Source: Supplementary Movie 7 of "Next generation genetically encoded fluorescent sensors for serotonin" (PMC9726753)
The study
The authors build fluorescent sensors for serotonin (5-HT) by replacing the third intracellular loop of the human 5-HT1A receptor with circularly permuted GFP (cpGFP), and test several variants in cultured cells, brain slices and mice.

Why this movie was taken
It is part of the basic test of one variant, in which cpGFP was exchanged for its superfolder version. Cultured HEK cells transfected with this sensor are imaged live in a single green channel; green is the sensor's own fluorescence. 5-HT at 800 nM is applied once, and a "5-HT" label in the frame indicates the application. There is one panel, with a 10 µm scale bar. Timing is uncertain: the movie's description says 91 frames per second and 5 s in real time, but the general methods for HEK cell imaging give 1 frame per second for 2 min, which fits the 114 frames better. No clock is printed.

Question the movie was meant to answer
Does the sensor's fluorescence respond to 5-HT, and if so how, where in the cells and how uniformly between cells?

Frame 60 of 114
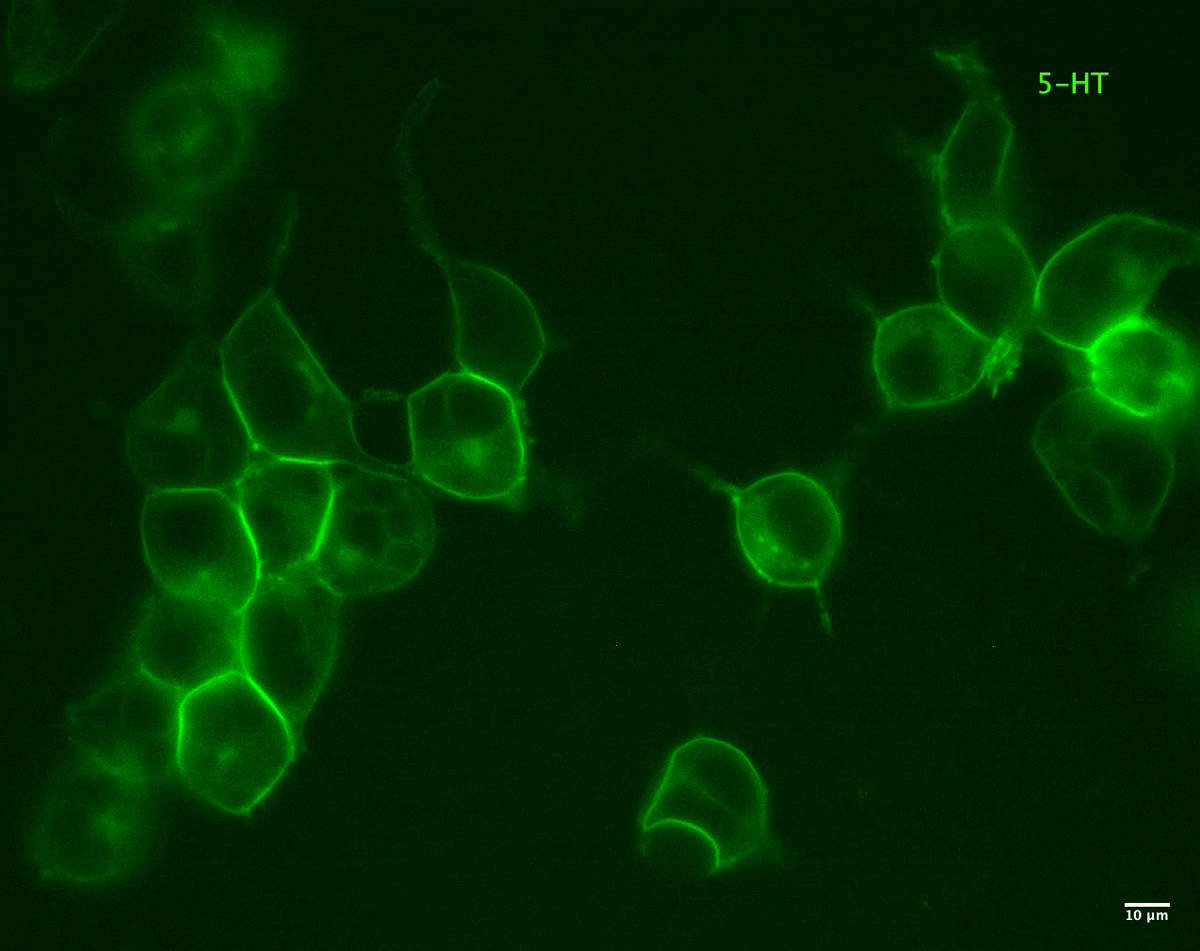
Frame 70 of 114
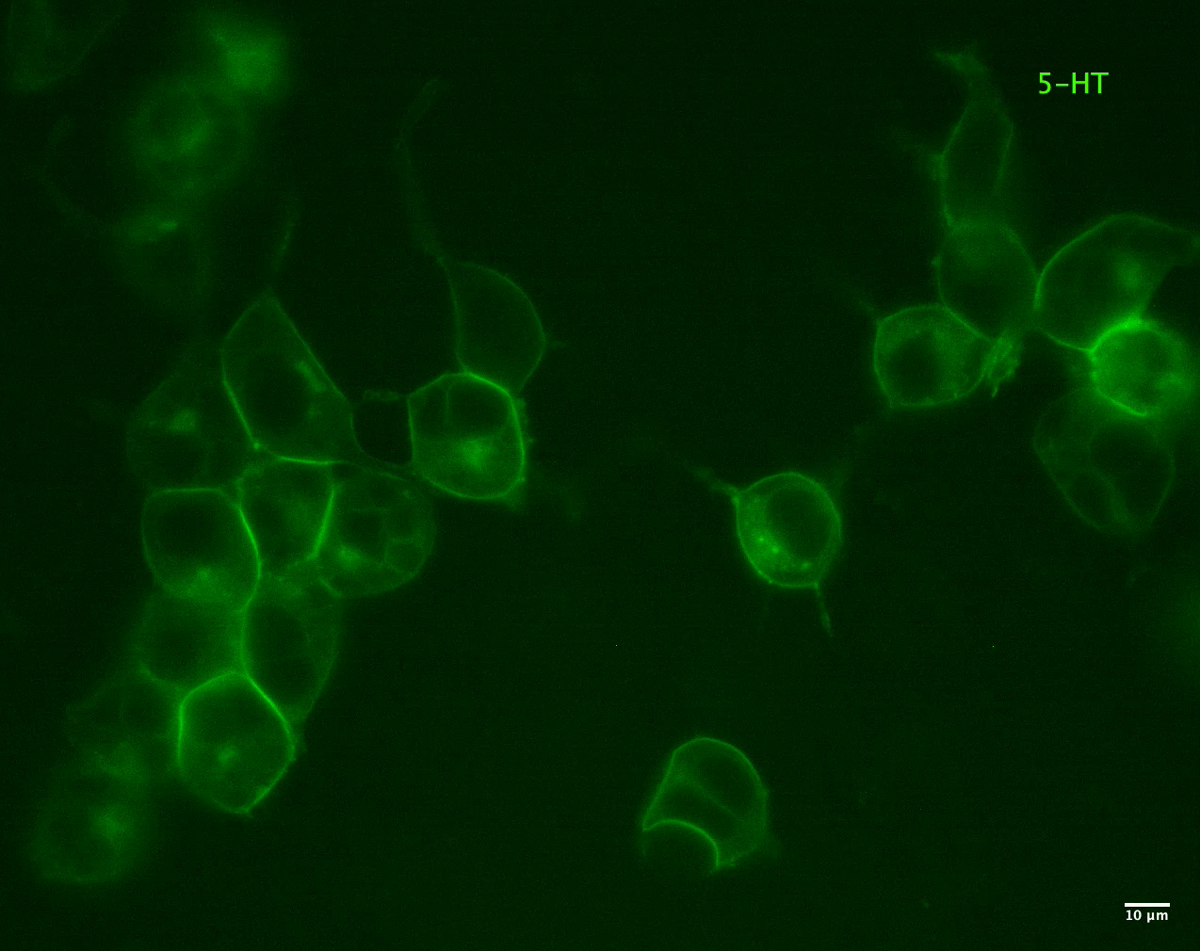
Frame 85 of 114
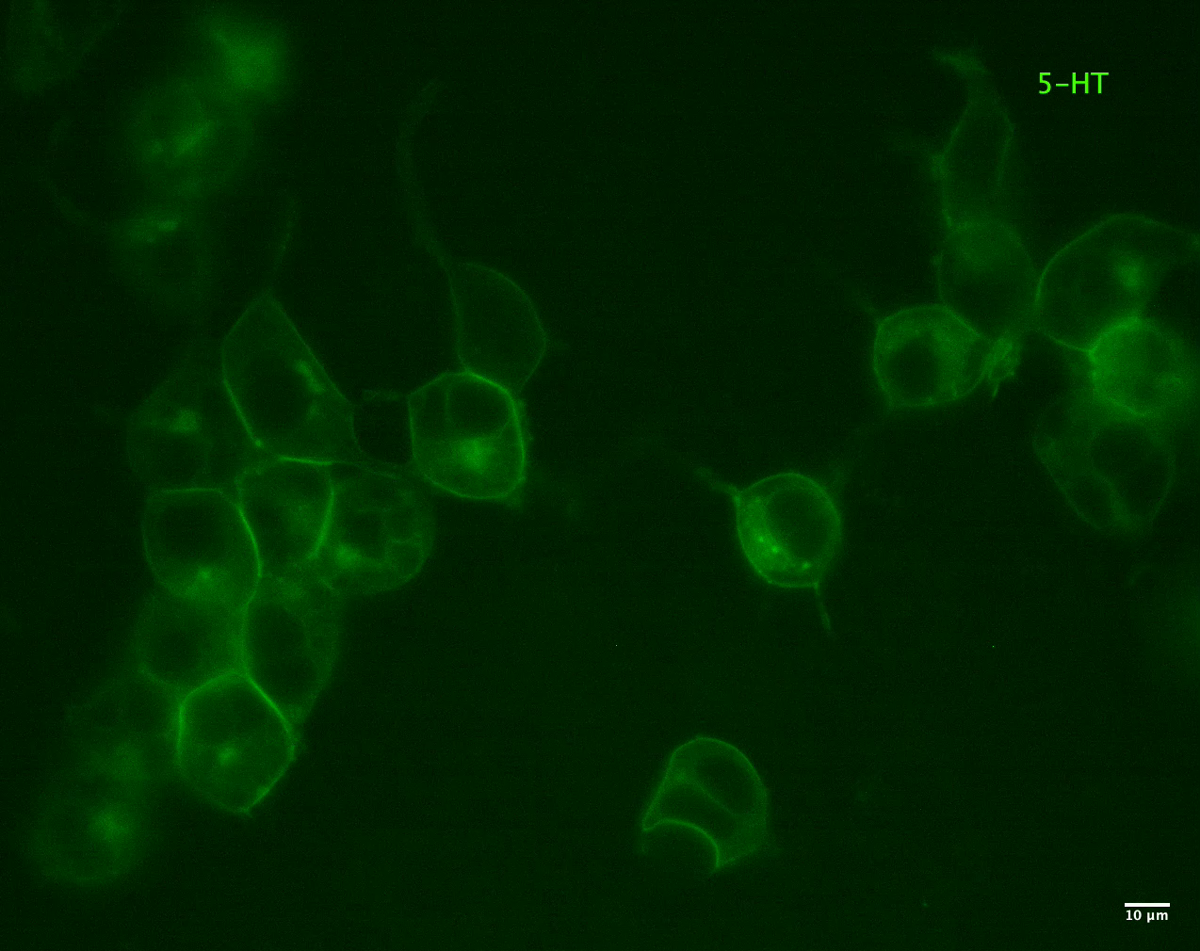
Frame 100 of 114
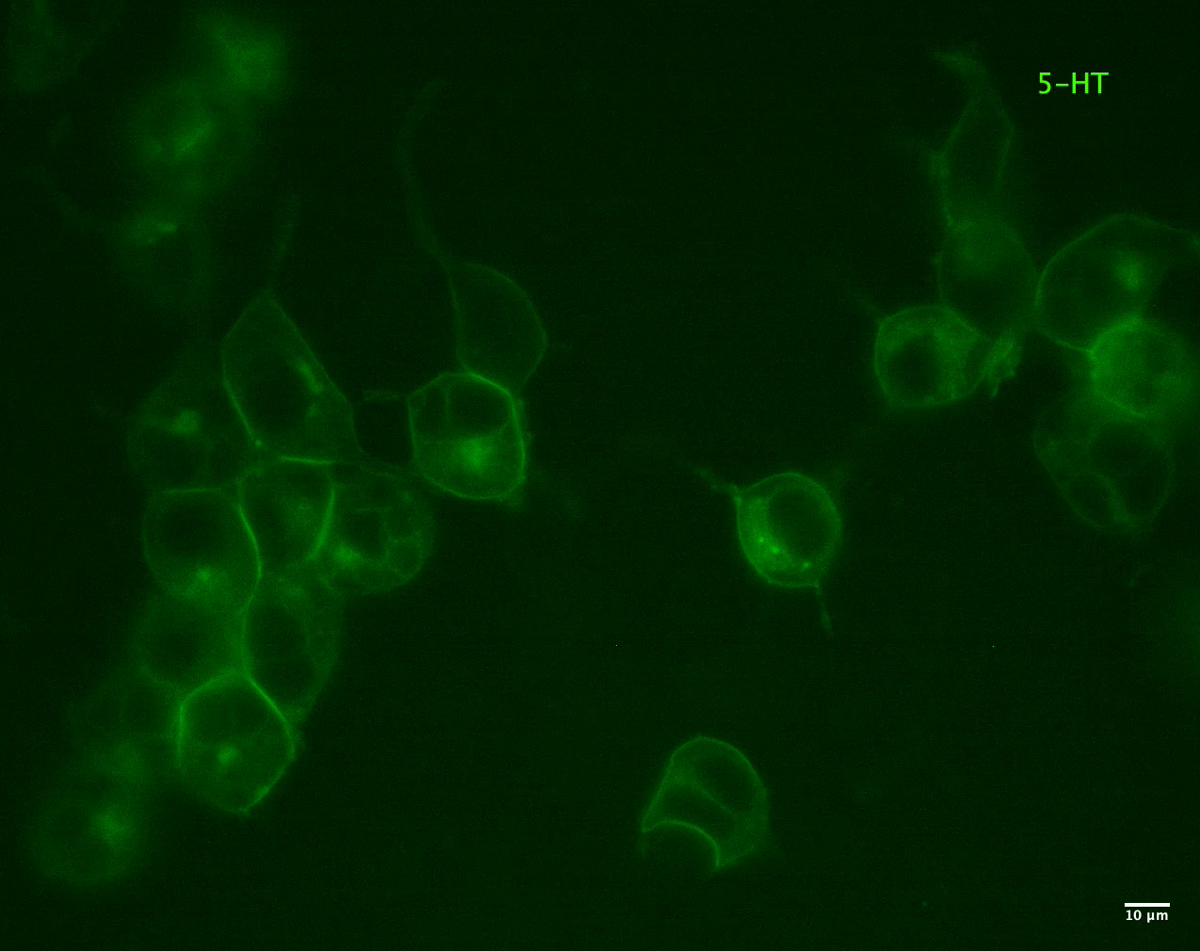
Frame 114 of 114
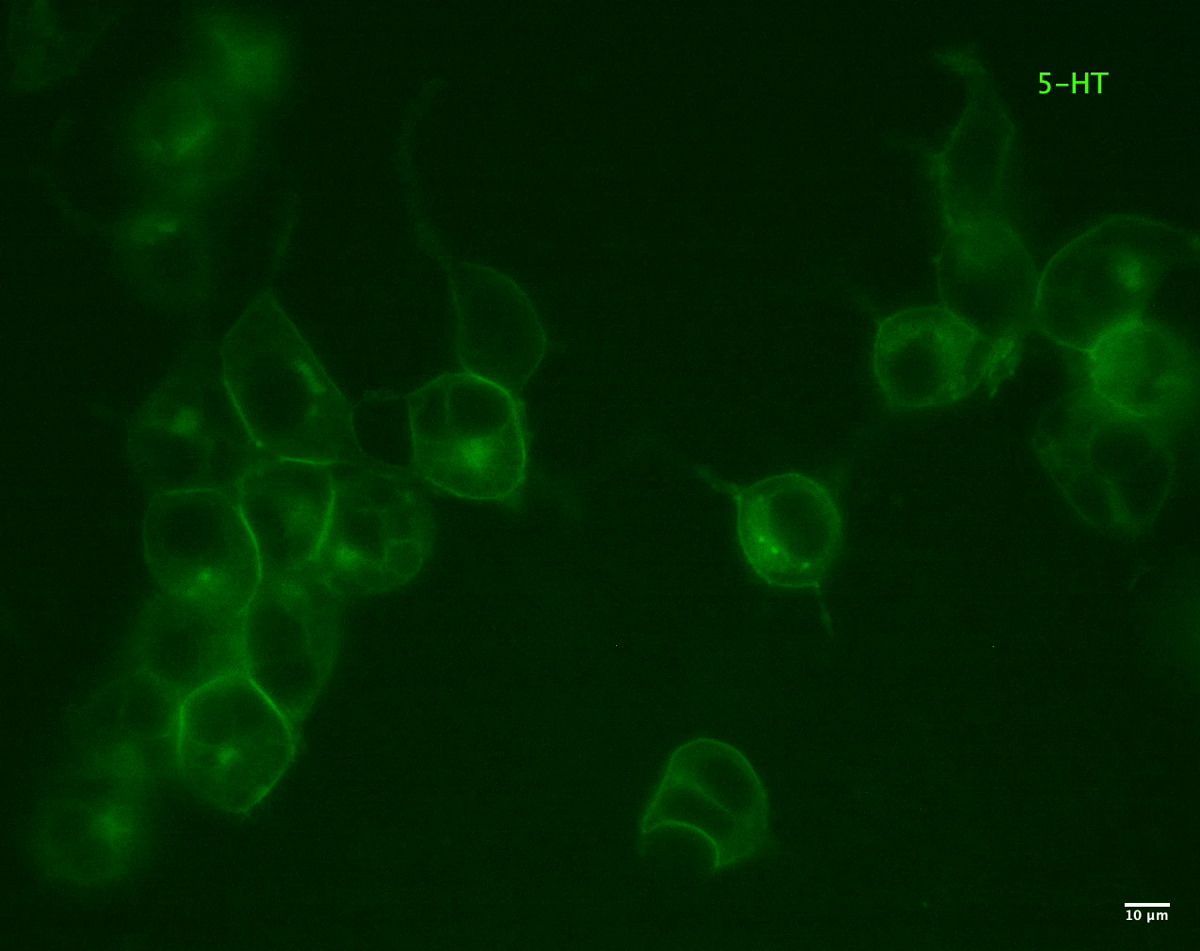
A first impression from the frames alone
Two sensor pools in one cell separate after 5-HT: the surface darkens, the internal pool is largely spared. Seen: outer rims, contacts and thin processes lose most of their signal after the label, while perinuclear patches, the isolated cell's puncta and its cytoplasmic crescent persist and come to stand out. Earlier notes put most in-focus patches at about 5 to 15% loss, against roughly 60 to 75% at membranes. Established: cpGFP in the third loop faces the cytosol in every compartment, and charged 5-HT crosses membranes poorly. Inference: the internal sensor is either folded but unreached by ligand, or immature and unable to respond. In the first case the cell acts as a live map of where serotonin cannot go. The internal pool also serves as an in-cell control against bleaching and a general cytosolic pH change.

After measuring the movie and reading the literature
Sensor inside cells stays bright when serotonin arrives
When serotonin is added, sensor on the cell surface loses about 60% or more of its light, while the patches of sensor measured inside the same cells lose little or none once surface glare is removed; whether serotonin cannot reach them or they cannot respond is untested.

What is untested comes first: no movie has a permeant agonist, a binding-dead sensor or an organelle marker, so the cause of the effect cannot be settled here.

The effect itself is plain. These HEK cells carry a sensor that goes dark when it binds serotonin. Most is in the outer membrane, but many cells also hold some inside, as a perinuclear patch, puncta or a crescent beside the nucleus. Membranes fall to 0.34 of their earlier light; 14 of 15 internal sites lose only 0-30% raw. Much of that dip is glare from membrane above and below, since it has the membrane half-time. In nine of nine patches, contrast over nearby dark cytoplasm stays at 0.87-1.12 (mean 0.97, membranes 0.42). Three other sites kept a 15-28% loss after a cruder correction. Sites were hand-picked; among blobs chosen before the drug, membrane spots included, 32 of 56 stay clearly above the membranes. Drift is below one pixel.

Four of five other movies show the split with haze correction, at sites chosen among the most spared. The fifth is only suggestive: three of its six sites fell almost like membrane.

Why is the inside spared? Either serotonin, which crosses membranes poorly, does not reach the luminal pocket, or the internal sensor is immature and cannot respond. The main movie cannot tell. Movie 5 (1600 uM) leans to the first: its internal light falls late, losing 2.95 x10^-3 of initial signal per frame in the tail against 0.30 at baseline, and 1.43 for the same variant at 200 uM. But this is one movie per dose. Movie 6, at 50 nM, loses 1.74, which breaks the order across variants; as a fraction of what is left, Movie 5 patches lose little more than membranes (0.81 vs 0.85) and Movie 4 patches no more (0.92 vs 0.90). One outlier lifts the early hold. Focus, bleaching or pH could contribute. I put lack of access at about 62%.

As an in-cell control, the internal pool argues against bleaching or lamp change as the cause of surface dimming; for pH this was not tested.

The paper does not report the split in what I read. It places ROIs around the membrane and states there is no noteworthy intracellular aggregation; Fig. 2b shows faint remnants without comment. The principle is known: in HEK293 cells dopamine activates only surface D1 receptor, and a permeant agonist also reaches the Golgi pool. This is a clean new case of a known kind. A likely practical point, inferred, is that ROIs covering whole cells would understate the sensor's response.

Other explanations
1. Immature or misfolded internal sensor that cannot respond (about 23% as main cause; a part of it is likely, e.g. bright inclusions in Movie 4). For: overexpressed receptors are often retained, and every movie at low 5-HT fits it. Against: the late internal loss in Movie 5, one movie only.
2. Lumen conditions (pH, redox) prevent binding or quenching (about 7%). Not tested.
3. Internal light mostly autofluorescence or degraded GFP (about 7%). For: puncta. Against: patches are 51-151 grey levels above background, the range of many membranes. No untransfected cell was measured.
4. Optical, display or focus artefact (about 1%). Against: drift <1 px, haze adds apparent dimming to patches, and the split repeats in four movies.
5. New internalisation filling the patches: not needed, since patches were there before 5-HT.
For the late loss in Movie 5: slow 5-HT entry (about 45%), photobleaching or focus (30%), acidification by millimolar 5-HT (25%).

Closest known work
PMC9098220 (opened), nearest: in HEK293 cells 10 uM dopamine activates D1 receptor only at the plasma membrane, while permeant SKF81297 also activates the Golgi pool; in HeLa, dopamine reaches Golgi through OCT2. Same: impermeant monoamine, HEK cells, surface/internal split. Differs: dopamine, D1 with a nanobody reporter, with the permeant agonist and transporter tests missing here. Left as new: only that the split is visible in a 5-HT1A/cpGFP sensor with 5-HT, and the unproven late loss in one high-dose movie.
PMC6874132 (opened): ER- and membrane-targeted sensors; S-ketamine enters the ER in seconds. Same logic, permeant drug.
PMC8820738 (abstract only); PMC8208814 and PMC8112862 (abstracts only): subcellular drug permeation, and Golgi/surface opioid receptor pools.
PMC11374718, PMC10262203 (opened, keyword passages): cpGFP receptor sensors; no internal-pool comparison in those passages.
The ten searches are not exhaustive.

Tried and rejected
NMF gave a 'rising' internal component, a non-negativity artefact. DoG contrast seemed to rise (14.7 to 21.6) because its surround loses membrane light. One neighbour ROI near a membrane gave a false 1.6x rise at (225,756); the local-minimum version gives 1.12. Curvature blobs include membrane spots, so their median does not measure the internal pool. Two Movie 5 sites proved to be membrane-like (early ratio 0.27-0.29) and show little tail loss (0.99, 0.94). Movie 1 has almost no tail loss inside (0.18 x10^-3 per frame; membranes 0.22), and its baseline is contaminated by an early step. A dose series across variants was rejected, because Movie 6 breaks the order.

